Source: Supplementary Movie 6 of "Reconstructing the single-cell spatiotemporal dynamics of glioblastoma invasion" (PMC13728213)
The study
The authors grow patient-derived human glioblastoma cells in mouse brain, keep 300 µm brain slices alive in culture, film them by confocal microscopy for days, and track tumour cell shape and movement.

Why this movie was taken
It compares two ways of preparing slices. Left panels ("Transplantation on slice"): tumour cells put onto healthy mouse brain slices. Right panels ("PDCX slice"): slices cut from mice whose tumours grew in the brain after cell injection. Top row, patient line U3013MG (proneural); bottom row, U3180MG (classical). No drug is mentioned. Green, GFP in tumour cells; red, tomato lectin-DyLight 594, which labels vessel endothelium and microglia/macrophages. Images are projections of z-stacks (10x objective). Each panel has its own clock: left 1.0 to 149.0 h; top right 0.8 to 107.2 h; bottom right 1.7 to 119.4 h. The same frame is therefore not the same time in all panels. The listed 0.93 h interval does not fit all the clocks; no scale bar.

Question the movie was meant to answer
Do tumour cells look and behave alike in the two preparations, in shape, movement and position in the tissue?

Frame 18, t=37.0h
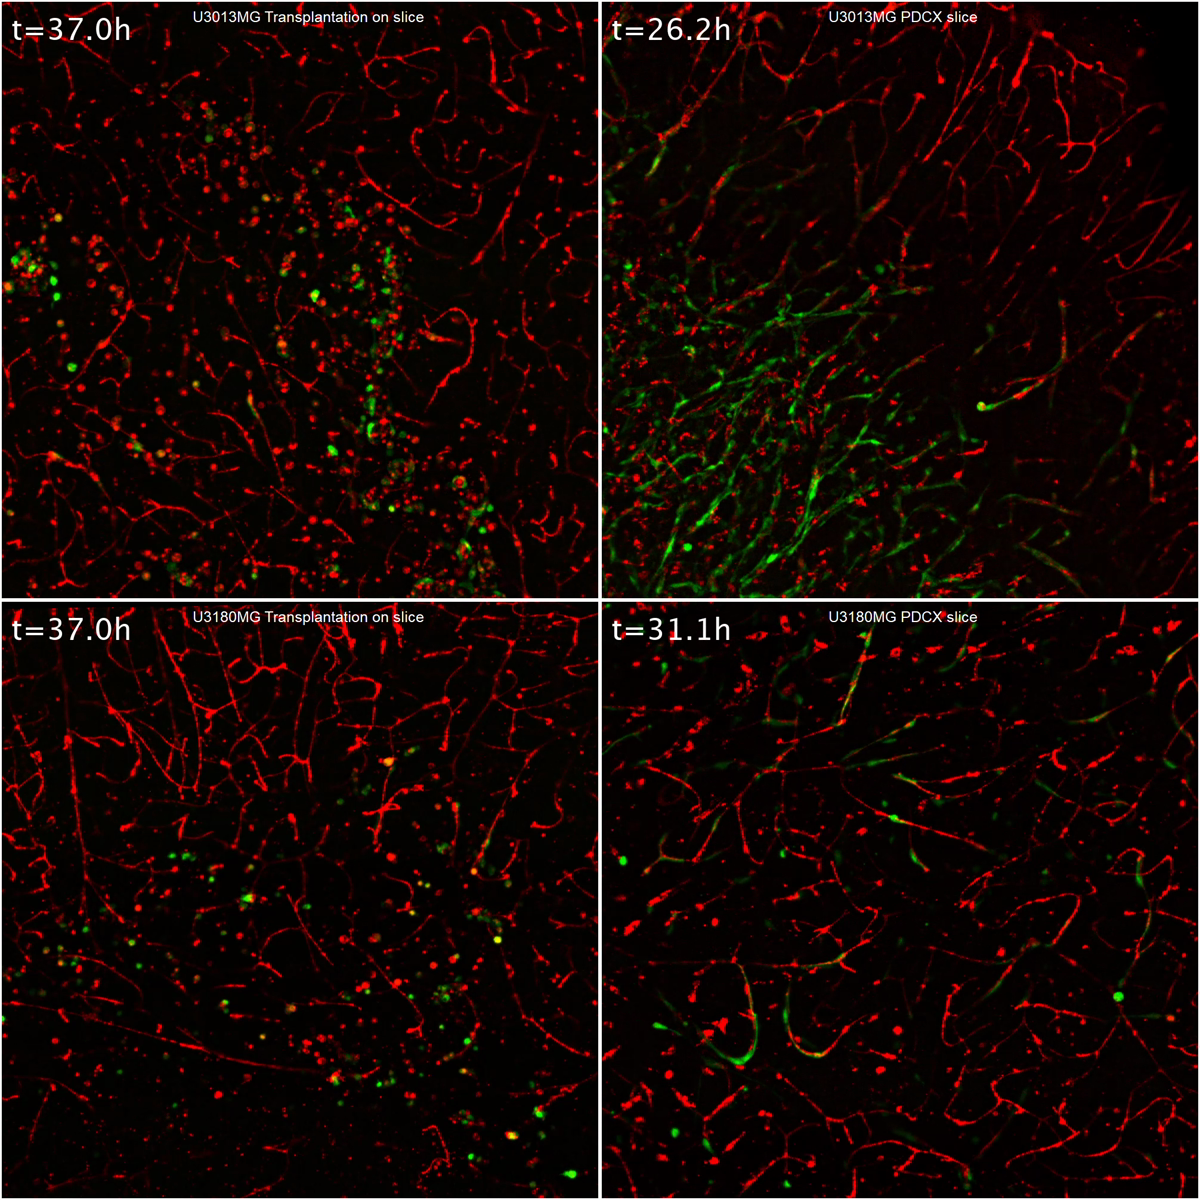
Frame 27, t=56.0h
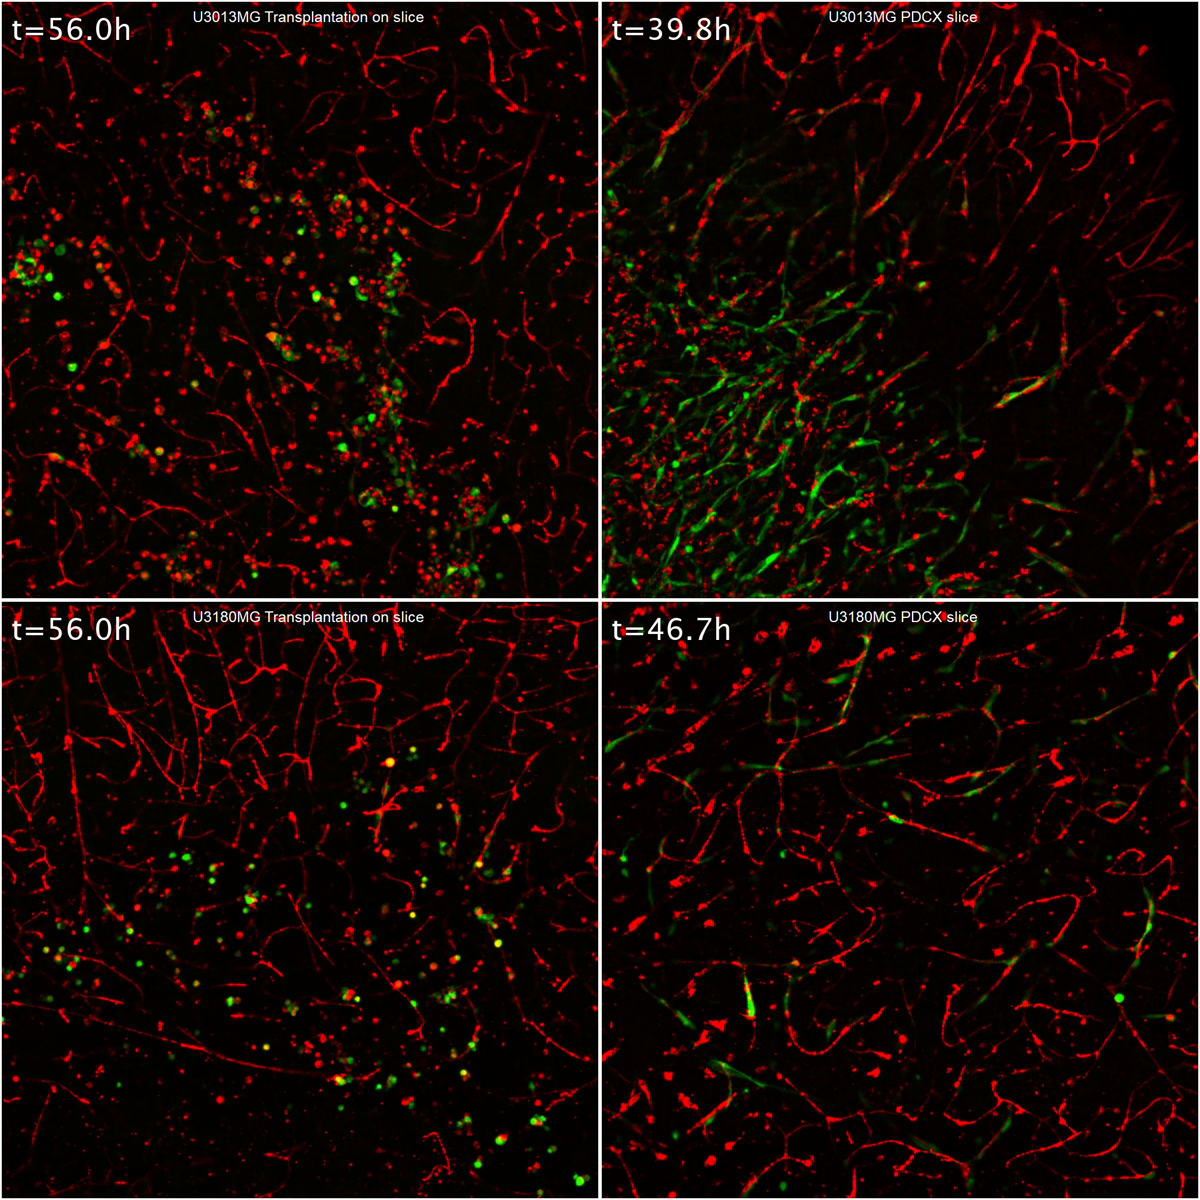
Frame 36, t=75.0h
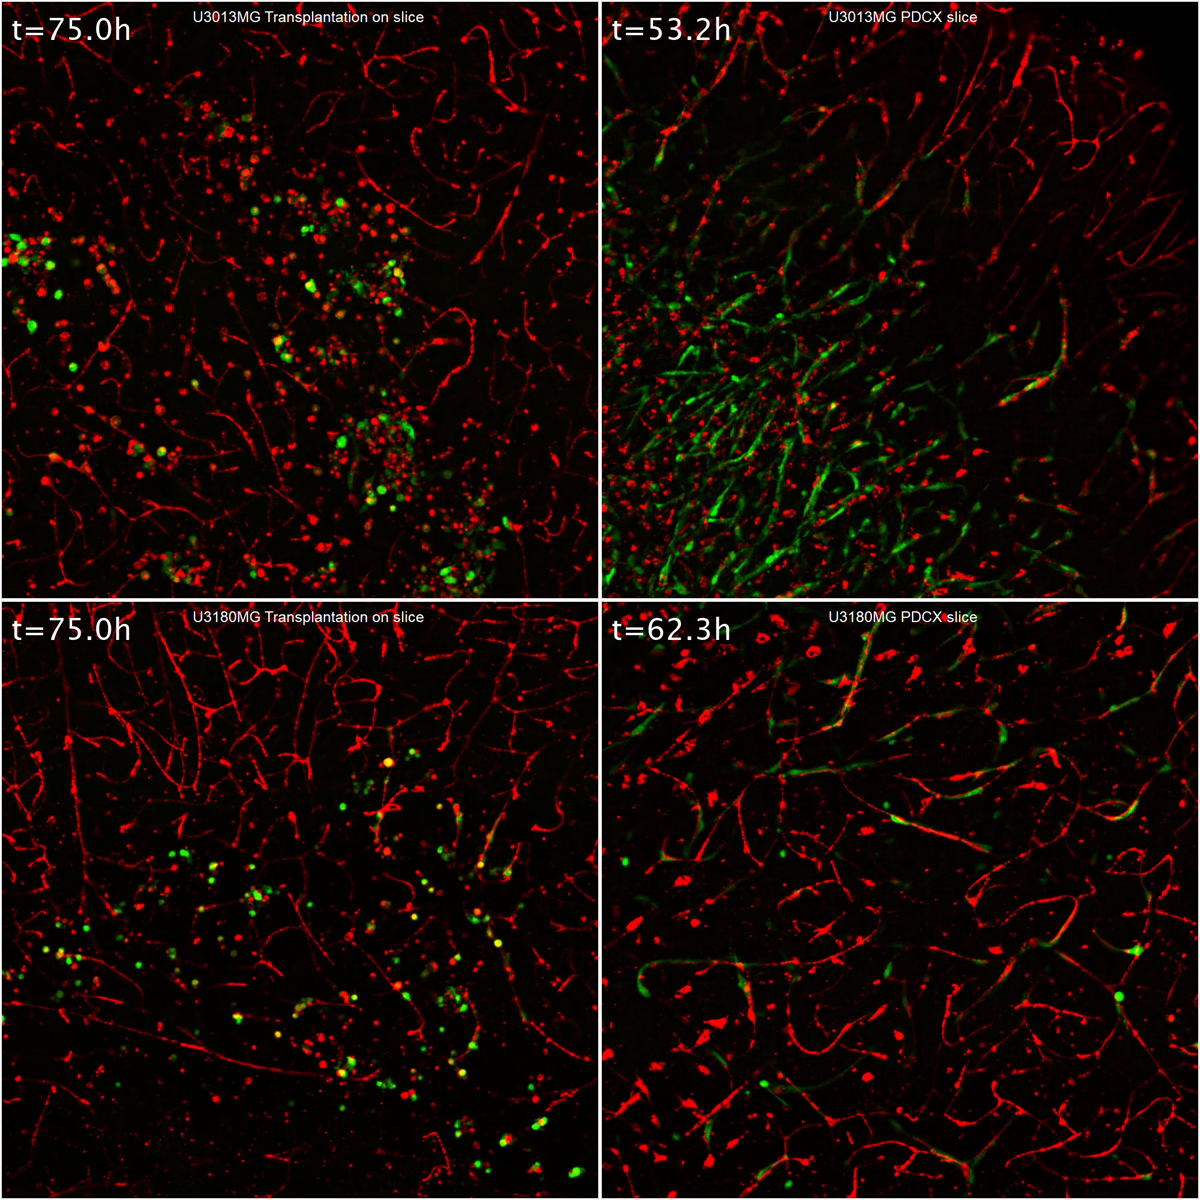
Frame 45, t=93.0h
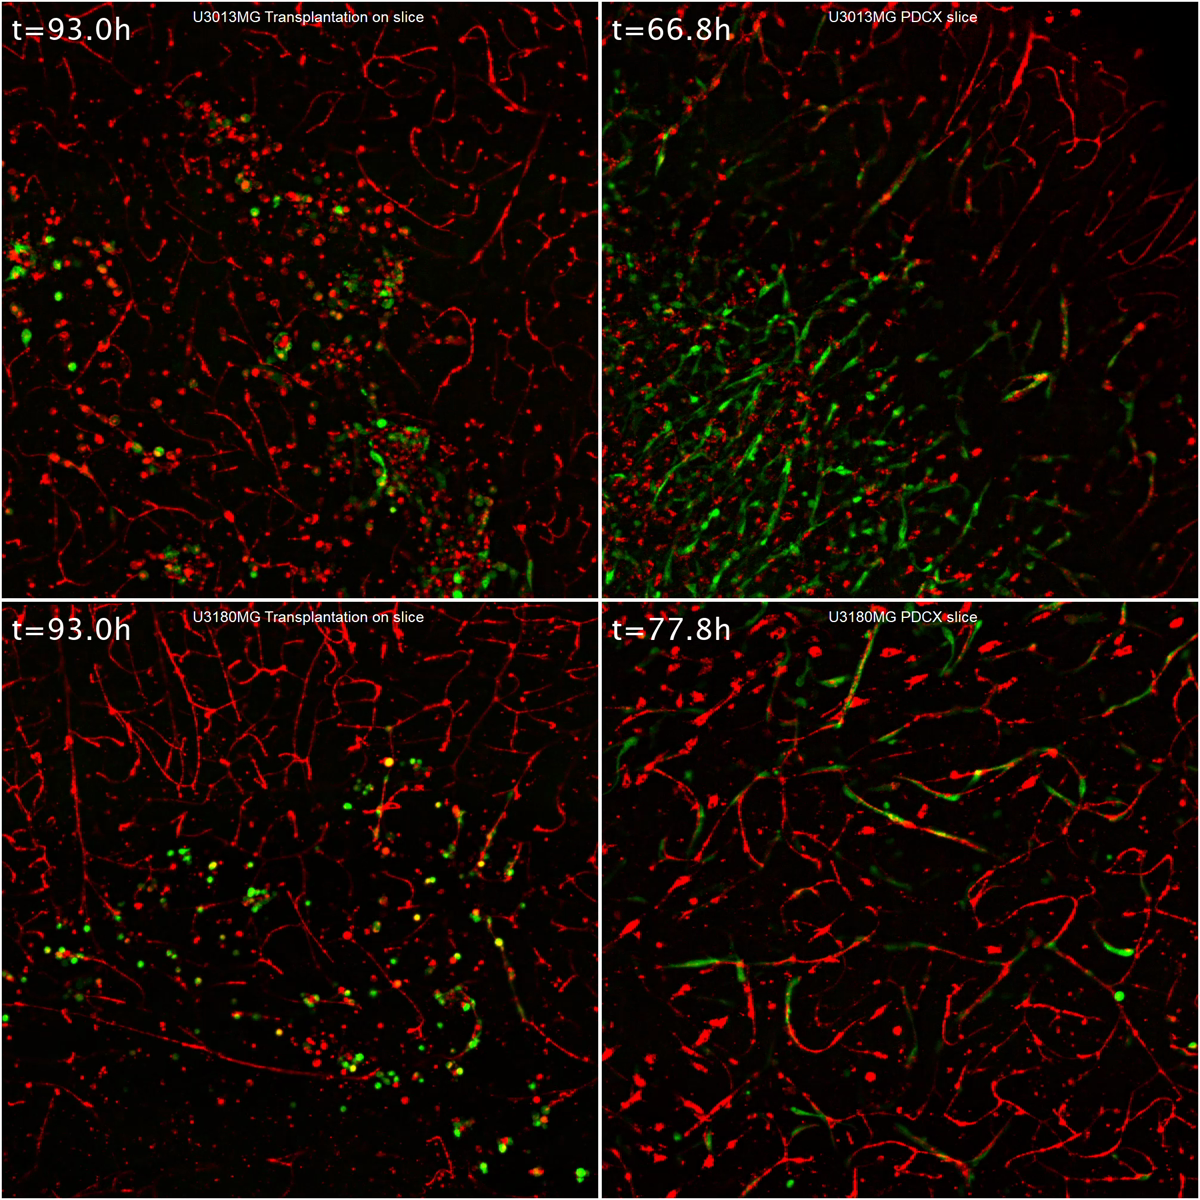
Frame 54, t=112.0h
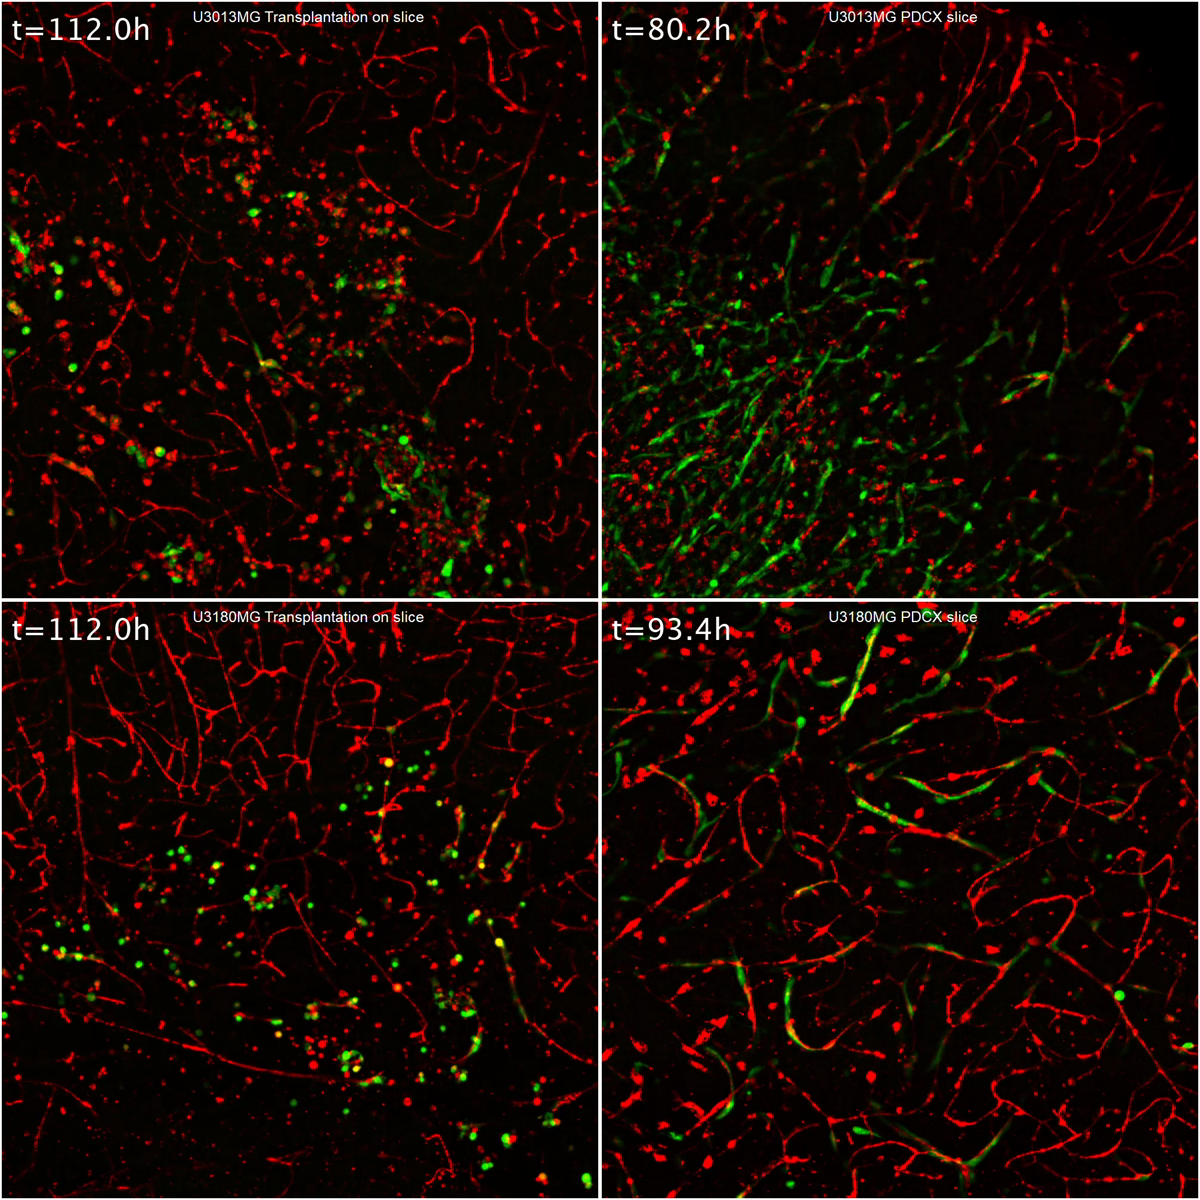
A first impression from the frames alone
Thin vessel links at a branch point fade after a tumour cell occupies and crosses it; tumour bodies later sit at the fan's near ends. Seen: thin lectin-labelled links join the branch point to nearby vessels early on. From about 47 to 62 h a GFP-positive cell spreads arms over the branch point and then extends along the link toward the fan. By about 85-95 h that link is hard to see, although lectin signal elsewhere in the panel is brighter. From about 91 h several thick GFP-positive bodies lie at the fan ends facing the gap. Known: unperfused capillaries regress in slices, and glioma cells on vessels can displace wall cells. Inference: the tumour cell may have used a regressing link, sped its loss, or masked it, and cells may stall where the track ends. Passage followed by loss would mean that invading cells alter their own route map.

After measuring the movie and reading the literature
Brain capillary links detach and pull back
In one cultured brain slice, two capillary links that tumour cells had touched did not fade but detached and pulled back into stumps; some vessel segments without tumour cells on them did the same, and a tumour cell later crossed one of the two gaps.

Whether the tumour cell caused the loss is untested here, and the count I could make does not settle it. What can be shown is what kind of loss it was.

The first reader saw thin capillary links at a junction vanish after a U3180MG tumour cell crossed, and suggested that invading cells alter their own route map. The cell's arm reaches the junction at about 47 h and the cell lies along the link to the vessel fan by about 60 h. The lectin signal thins at the near end under it, then partly returns. The link stays bright to 78 h, weakens at 79.6 h and is gone at 81.3 h. The far end collapses into a bulb that moves away, the junction shifts the other way, and 57% of the lost lectin signal appears in the bulb, while the tissue does not shift. A second link, also touched earlier, detaches at 83-86.5 h and withdraws over about 20 h. So 2 of 2 links followed at this junction detached and retracted. Tension is an inference; no force was measured.

Cause remains open. For the tumour cell: local thinning beneath it, and both links visited. Against: segments with little GFP retract in the same panel and in the transplanted-cell panel, and about half of vessel length is visited anyway. In this panel 3 of 66 visited and 7 of 83 unvisited segments were lost (p=0.51), but several unvisited losses look like microglia. In the top-left panel visited loss was higher (3 of 43 v 4 of 128). Pooled over four panels it was 15 of 186 v 27 of 408. A tumour effect is neither shown nor excluded.

Repeats: two clear snaps in Movie 1F, both with GFP cells close by; only mild loss in 3E; none recognised in the 4B candidates viewed. One of three other movies therefore repeats it.

Cells do not always stop at the gap. In 1 of 2 gaps a tumour process crossed along the former path at 109 h and the body followed by 119 h. The path is nearly straight and another process nearby extended off it, so a guiding sleeve is only a possibility.

The source paper reports vessel retraction in other lines and says U3180MG leaves the network undisrupted. Supplementary Fig. 9F shows a late dip to about 91% and ends near 65 h, before these breaks. The nearest opened paper, PMC5919759, describes pinching then retraction of blocked cortical capillaries. This is a new case of that known process. Tumour-free slices followed beyond 80 h, with CD31, collagen IV and pericyte stains, would decide the rest.

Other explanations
1. Tumour traction or wall damage triggered this break (about 0.35). For: thinning begins at the left end while the cell is on it, the break opens there after the cell moved right, both followed links had been visited, and a third visited segment (x310 y242, f21-27) withdrew with its cell. Against: about 20 h from the cell's main occupation to the break, partial recovery between, retractions with little GFP, and about half of vessel length is visited in any 12 frames (0.47-0.54), so prior visits are common by chance.
2. Soluble tumour factor, as the authors suggest for other lines (about 0.15; may combine). For: retraction without contact. Not testable here: no matched tumour-free region.
3. Microglia or macrophages sever or engulf vessels (about 0.1). For: round lectin-positive cells at the transplanted-panel event. Against: none seen at the left end of link 1 in f45-47.
4. Masking, focus or drift (about 0.05 for link 1). Against: zero flow and bulb gain; a projection cannot fully exclude local z-movement.
5. Cells are stopped where the track ends: contradicted in 1 of 2 gaps (link 2); the link 1 gap stays empty to the end.

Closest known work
Nearest: PMC5919759 (passages opened). Obstructed mouse cortical capillaries are pruned by pinching of an endothelial segment at one end, then retraction of that segment. Same sequence; differs in being in vivo, over days, without tumour. What is left as new: the same sequence within hours in U3180MG slices, and one tumour cell crossing a gap afterwards.
PMC13728213 (source, opened): retraction of vessels at the border of other lines, stated absent for U3180MG.
PMC4102477 (passages opened): U87 cells on mouse slices pull and bend vessels within hours by flectopodia and alter pericyte contraction; no rupture in the passages read.
PMC5709745 (passages opened): loss of branching complexity in late mouse glioma; network level.
PMC4401640, PMC4401649 (abstracts only): developmental regression by endothelial rearrangement.
PMC6863948 (abstract only): cornea, new sprouting favoured over reuse of abandoned vessels.

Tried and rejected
Fading, masking and drift as full explanations: rejected for link 1. Abrupt-loss detector: link 1 was its longest hit (51 px), a positive control, but many of its 21 hits in the panel are moving microglia; hit counts per panel (7, 6, 7, 21) were not used as rates. The detector on 1F, 3E and 4B gave many hits at clip fades and brightness changes; only hits checked by eye are used. Claim from my first draft that visited and unvisited links are lost 'as often': withdrawn, because microglia contaminate the unvisited group and other panels disagree. Link-tip tracking failed.

